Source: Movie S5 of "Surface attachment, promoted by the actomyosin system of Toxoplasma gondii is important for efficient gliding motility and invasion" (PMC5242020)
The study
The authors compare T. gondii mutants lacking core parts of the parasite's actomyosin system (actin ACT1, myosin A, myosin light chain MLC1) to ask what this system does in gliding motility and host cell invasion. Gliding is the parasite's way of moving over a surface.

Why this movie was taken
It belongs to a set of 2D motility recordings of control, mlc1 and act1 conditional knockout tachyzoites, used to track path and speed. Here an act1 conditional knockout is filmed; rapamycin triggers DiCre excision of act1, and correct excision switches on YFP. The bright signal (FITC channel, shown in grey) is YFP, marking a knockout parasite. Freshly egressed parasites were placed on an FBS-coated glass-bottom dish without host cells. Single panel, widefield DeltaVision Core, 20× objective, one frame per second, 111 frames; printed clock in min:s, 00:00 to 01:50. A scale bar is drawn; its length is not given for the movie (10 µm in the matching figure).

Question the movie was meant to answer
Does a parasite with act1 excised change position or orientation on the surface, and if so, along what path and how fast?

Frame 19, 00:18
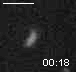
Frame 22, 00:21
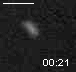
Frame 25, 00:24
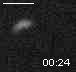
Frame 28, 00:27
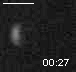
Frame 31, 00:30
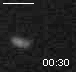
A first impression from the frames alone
Knockout gliding looks all-or-none: over three circles at near-control pace, between two idle periods. Seen: the cell idles, starts abruptly at about 00:16, circles just over three times with most early steps at 1.0-1.4 µm/s (bar taken as 10 µm), slows over the last lap and stops. Known: in the standard model actin-MyoA supplies the force, and earlier act1 knockout trails were mostly half or full circles (PMC3954763, cited in the notes). Inference: if losing act1 simply weakened the motor, a permanently slow glider would be expected. A near-normal bout instead suggests that act1 loss limits starting or holding a glide more than its speed. Residual ACT1 is an equally open explanation.

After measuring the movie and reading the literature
Actin-knockout parasite glides at near-normal speed, then stops
One Toxoplasma parasite with its actin gene removed sat still, circled just over three times at about the pace of one normal parasite, then gradually slowed and stopped, which fits what the source paper already measured and concluded for these mutants.

The bout is real in the one cell shown. With the bar taken as 10 µm, the parasite sits at the tracking floor for frames 1-17, launches within one frame, makes about 3.2 counter-clockwise turns over 63 µm in 63 s, and is still again from about frame 82. Its axis turns with its path and the idle stretches do not drift, so flow, stage movement and splicing do not explain it.

What cannot be tested here comes first: whether this cell still held actin, how long after rapamycin it was filmed, and how often unselected cells start a bout. The movie therefore shows a pace and a pattern, not their cause.

Pace is control-like in 2 of 2 act1 knockout cells: 1.03 and 1.04 µm/s while moving, against 1.00 and 1.11 in two RH controls; two mlc1 knockouts are slower. Pattern is weaker. Still periods on both sides of one steady bout occur in 1 of 2 act1 knockouts and 0 of 2 controls. The other act1 knockout moves in bursts with almost no long rest (4 of 99 windows). Abrupt rises occur in both controls, so they are not a knockout trait. Nor is the bout all-or-none: lap means fall from 1.20 to 0.92 and then 0.63 µm/s. The cell also pivots nearly 40 degrees before launch.

The reader's inference is the paper's own. In 3D, fewer knockouts move (about 41% falls to about 6%) and displacement drops, while mean speed is unchanged. In 2D, circular speed per boost is no lower than control. The Discussion says most knockouts stay immobile, movers go at near wild-type speed, and actomyosin is needed to initiate and maintain motility. One result goes against the broad form: helical 2D gliding is reported shorter and slower. A CAP knockout shows a similar split, with lower maximum speed.

Residual actin stays open. YFP marks excision, actin decays over days, and egress is already rare at 36 h, so freshly egressed cells could be enriched for actin (inference). Against this, trails plateau from 48 h and jasplakinolide has no significant effect. A weakened motor is not excluded either, because speed at low load need not follow motor number (inference).

Verdict: correctly seen, already reported and interpreted. Only one cell's within-bout run-down is left, and it is neither typical nor tested.

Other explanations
1. Residual ACT1 drives the bout: about 0.5, untested. For: YFP reports excision, not protein loss; western signal about 40% at 48 h and a few per cent at 72 h; 2D method gives no time after rapamycin and says 'freshly egressed', while complete egress is about 12% at 36 h and near zero at 96 h, so egressed cells may favour more ACT1 (inference; cultures were also treated to enrich egress mutants); the paper cites another group reporting actin to 5 days. Against: trail formation is flat 48-96 h while ACT1 falls; jasplakinolide has no significant effect on act1 cKO trails, though the bar is lower with drug. Cytochalasin D lowers act1 cKO trails too, and equally in resistant-allele cells, which the authors call off-target.
2. Weakened motor: two laps at 1.15-1.20 µm/s oppose a permanently slow glider, but low-load speed need not follow motor number (inference), so it is not excluded.
3. Loss of adhesion or run-down ending the bout: slowing, wider circles, centre drift about 1 µm, image width 8 to 10.5 px then sharp again, so tilt or focus changed. Cell retention under flow is lost in act1 cKO. Not tested in this cell.
4. Artefact (flow, drift, splice): about 0.02; axis turns with path, idle stretches do not drift.
5. Clip selection makes the idle flanks look characteristic: likely, 0.5 or more; n=2.

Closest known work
Nearest: PMC5242020, the source (opened): same finding and same inference, in populations; left over is only the speed-against-time curve of one bout.
PMC3954763 (opened): about 10% of act1 KO leave trails, mostly half or full circles, same at 48 h with residual actin; differs in that this cell makes 3.2 turns; no act1 speed in passages read.
PMC6785269 (opened): loss of the actin regulator CAP reduces initiators in 3D with mean speed unchanged but maximum speed and track length lower; same split, different gene.
PMC3906025 (opened): counter-clockwise circling is a normal mode and wild-type parasites pause.
PMC11631758 (opened): F-actin flow model of circular gliding; assumes F-actin.

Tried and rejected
Stage drift, duplicate frames, scale error. My own earlier statement that control S1 shows the same idle-bout-idle form: withdrawn, since under one rule S1 is idle in 6 of 110 windows, longest run 2, against 39 of 106, longest 28, here. Launch abruptness as a knockout trait: rejected, both controls show it. Strict all-or-none speed: rejected. By-eye windows: replaced by three fixed speed cut-offs; main stays 1.03-1.04, S1 1.00-1.14, S6 1.04-1.34 µm/s. Controls are RH KillerRed in another channel, not the LoxPAct1 parent. The Drewry and Sibley residual-actin paper was not found by search and is known only as cited.

